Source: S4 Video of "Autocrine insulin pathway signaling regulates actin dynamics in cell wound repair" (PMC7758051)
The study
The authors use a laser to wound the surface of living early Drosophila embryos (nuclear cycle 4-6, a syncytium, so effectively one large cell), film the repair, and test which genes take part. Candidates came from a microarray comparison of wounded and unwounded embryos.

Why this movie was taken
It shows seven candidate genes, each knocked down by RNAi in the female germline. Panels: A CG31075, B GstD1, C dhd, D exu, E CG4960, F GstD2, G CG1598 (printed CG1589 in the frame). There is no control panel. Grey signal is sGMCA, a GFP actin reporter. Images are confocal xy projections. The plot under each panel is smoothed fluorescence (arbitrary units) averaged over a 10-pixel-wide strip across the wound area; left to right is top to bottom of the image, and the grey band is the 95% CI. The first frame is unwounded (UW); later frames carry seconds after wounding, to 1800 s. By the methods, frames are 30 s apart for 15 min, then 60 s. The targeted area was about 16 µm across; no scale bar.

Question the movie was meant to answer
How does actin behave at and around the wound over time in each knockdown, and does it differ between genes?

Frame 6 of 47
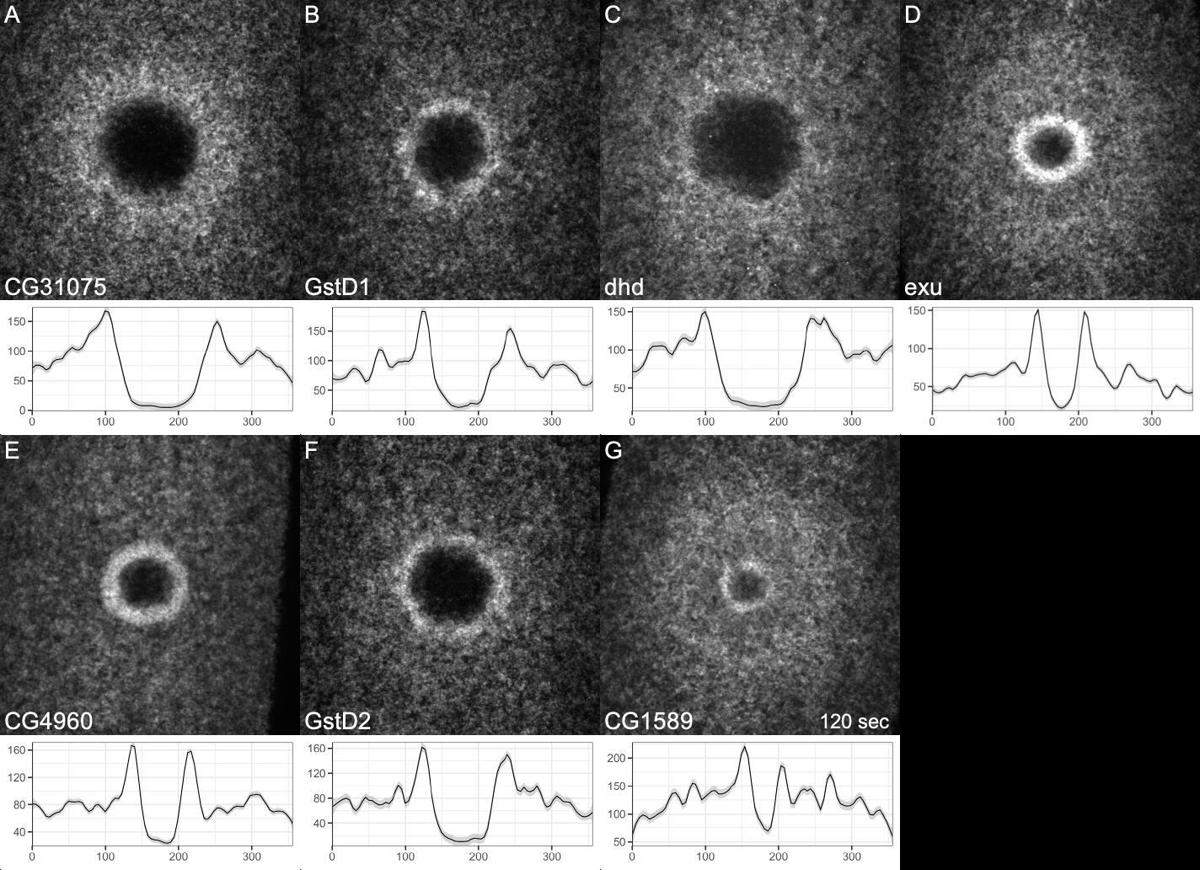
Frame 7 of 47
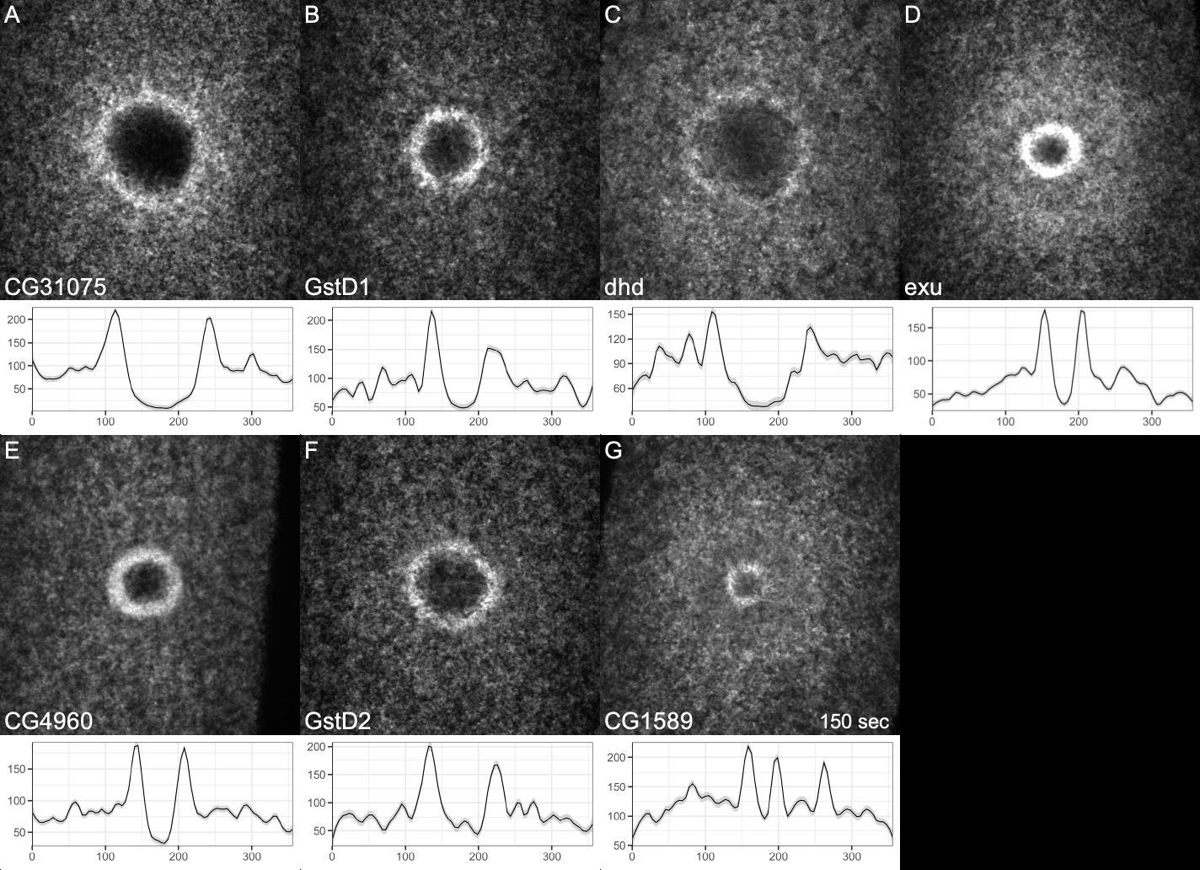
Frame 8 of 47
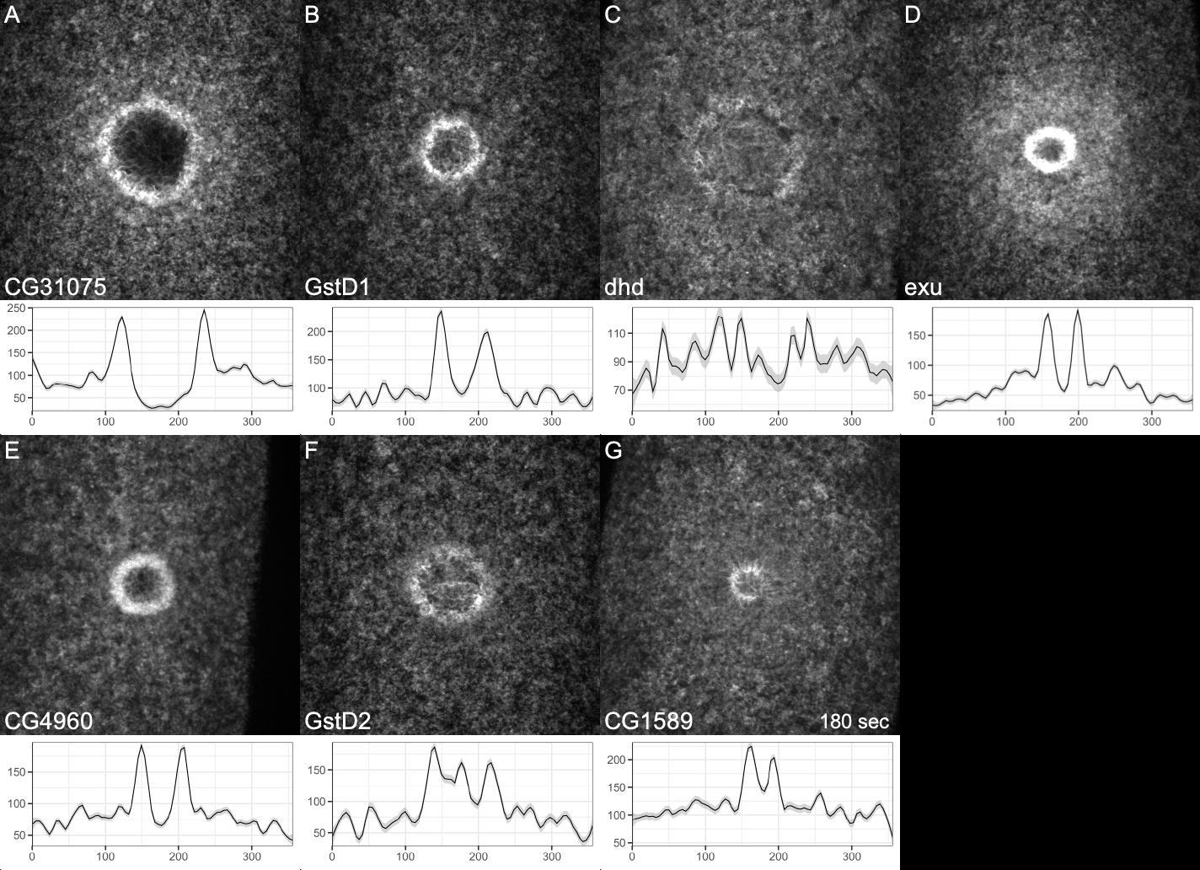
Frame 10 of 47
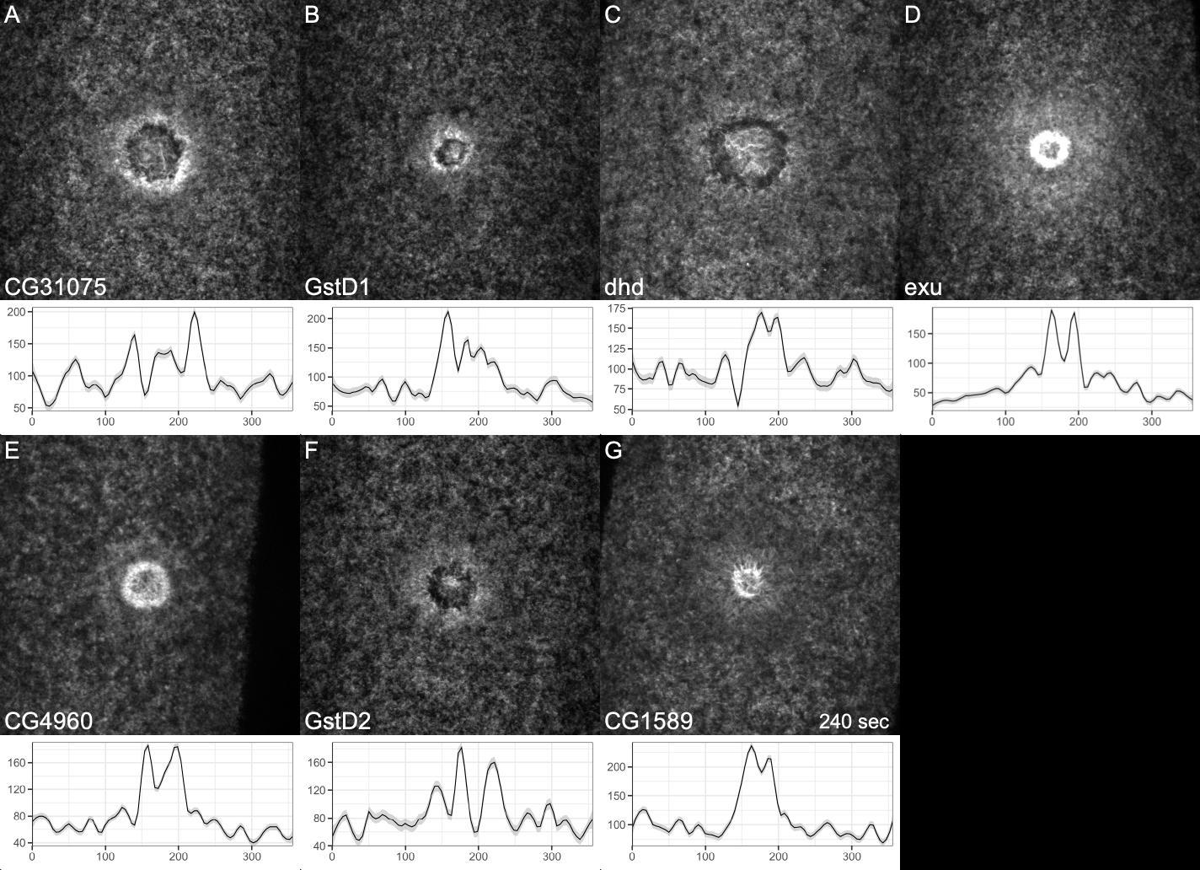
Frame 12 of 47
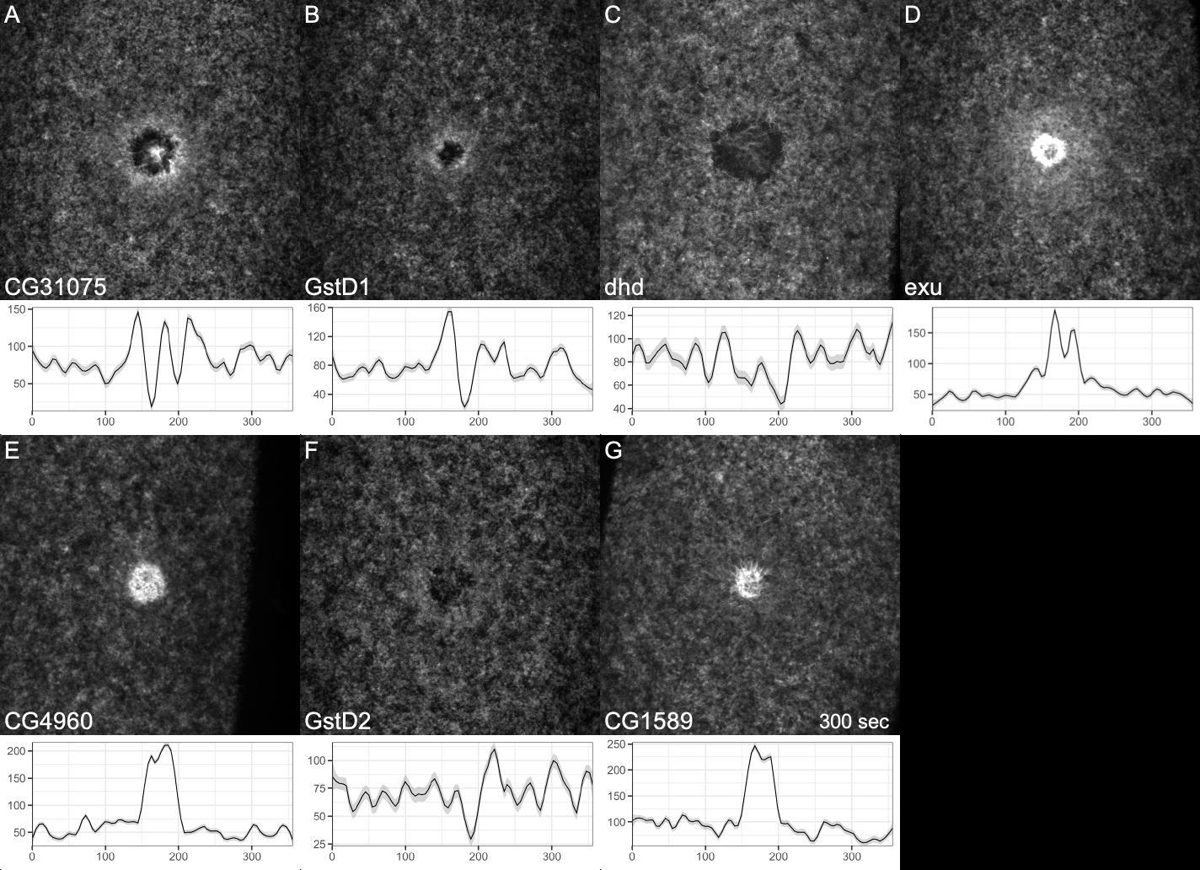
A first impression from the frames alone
A fibrous actin plug forms inside slow wounds, separates from the rim across an actin-poor annulus, then disappears. Seen: interior actin rises from about 150–210 s in the four embryos that kept widening until 60 s. In CG31075 the profile becomes three peaks (rim, centre, rim) by 270 s and the centre condenses to a spot that is gone by 360 s. In dhd the infill reaches about 170 units and then falls to about 80 or less. Onset times are close although wound sizes differ greatly. Inference: this may be a second contractile network, built on the resealed membrane or plug and poorly anchored to the rim, which contracts on itself and disassembles. The ring-forming embryos may make the same material but merge it with their ring. Wound-floor cytoplasm moving through focus remains possible.

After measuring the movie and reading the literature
Actin patch in some wounds detaches and vanishes
In 7 of 28 filmed fly embryos, all with large wounds, actin filaments briefly filled the wound, separated from its edge and faded away; in 3 of those 7 the patch measurably shrank inwards first.

The cause is untested: no myosin, membrane or depth data exist for these embryos. A weak ring as the cause, which my first draft favoured, was tested and failed: rim intensity was similar in separating and other embryos.

What is seen is narrower and firm. After a laser wound, the early fly embryo normally closes the hole with an actin ring. In four of the seven embryos in this movie (CG31075, GstD1, dhd, GstD2), actin also fills the hole, parts from the rim across a dark gap, and fades while the hole is still open. In CG31075 at 270 s the centre, gap and rim are 2.7, 1.2 and 2.3 times distant cortex; in dhd at 240 s they are 2.3, 1.1 and 1.4. GstD1 is weak. Filaments are visible in three. Three of nine embryos in S5 repeat it (InR, Akt1, Girdin), and none clearly in S3 or S2: 7 of 28 in all, one embryo per genotype. The control and buffer embryos lack it.

Does the patch contract? In three of seven, yes: CG31075, dhd and InR match best when shrunk 5-15% per 30 s, with most steps beyond the 0-5% found in nearby cortex. In GstD1, GstD2, Akt1 and Girdin the test fails or contradicts itself. Patch signal falls in CG31075 and dhd, so disassembly dominates. Edge erosion or sinking remains possible; the CG31075 hole later refills and empties.

Large wounds are the better correlate: 7 of 18 wounds of at least 42 px radius at 60 s separate, none of 10 smaller ones (cut-off chosen afterwards). Small wounds may leave no room for a gap, and 11 large wounds lack the full sequence. Centres fill at 120-210 s in 26 of 28, but in 7 of the 28, including control and buffer, the rim is then within 22 px, so ring closure could account for it.

The paper already reports the core. Fig 6 marks internal actin on exactly these four genes and plots the central line in CG31075; the text calls such actin short-lived. Figs 4, 8, 9, S2 and S3 mark it elsewhere, and control RNAi in S1 does not show it. Fig 5 shows lower ring intensity in these four, but in most other knockdowns too. A review from the same laboratory describes long filaments inside Arp2/3-depleted wounds and a poorly anchored nullo ring. What is left as new is the separation, and inward shrinkage in three embryos.

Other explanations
1. Dissolution from the edge without contraction, about 22%. For: signal falls, 4 of 7 show no contraction, edge outruns texture in dhd. Against: texture scaling in CG31075, dhd and InR.
2. Plug or cytoplasm sinking out of focus, about 15%. For: no xz data; the CG31075 hole refills and empties (0.86 at f16, 0.29 at f19). Sharpness outside the wound does not test depth inside it. Against: filaments, inward texture motion, projections rather than single planes.
3. Ring fragments pushed inwards, about 5%. Against: interior brightens with the rim still 38-54 px away in CG31075 and dhd.
4. Display artefact, below 3%. Against: normalised pixels, low saturation, visible filaments, repetition in S5.
Size-independent timing: not supported. Onset correlates with 60 s radius (rho 0.54, p 0.003, n 28), confounded by ring closure.

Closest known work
Nearest: PMC7758051 (source; opened in passages, with figures). Same: transient interior actin in these four genes, lost before closure. Left as new: only the described sequence of separation from the rim and, in 3 embryos, measured inward shrinkage.
PMC9497110 (Hui et al. 2022 review, same lab; opened in passages): Arp2/3 RNAi leaves 'unusually long linear actin filaments within the wound' and no ring; the nullo ring 'does not appear to be anchored to the plasma membrane' and degrades quickly. Same: interior filaments, lost anchoring proposed. Differs: anchoring concerns the ring, not a separate inner patch.
PMC10036328 (opened by keyword): no relevant passage returned.
PMC12924074, PMC6636100, PMC9564287: search results only, not opened.

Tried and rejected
Weak ring as predictor: no difference in peak rim intensity. Contraction in all separating embryos: 3 of 7 only. Contraction with conserved actin: signal falls. Size-independent onset: rho 0.54. Common infill in controls: not separable from ring closure. Focus jump outside the wound and saturation rejected as causes; axial movement inside the wound not testable. Late three-peak scores in control and buffer rejected, since the gap lies outside the closed ring.

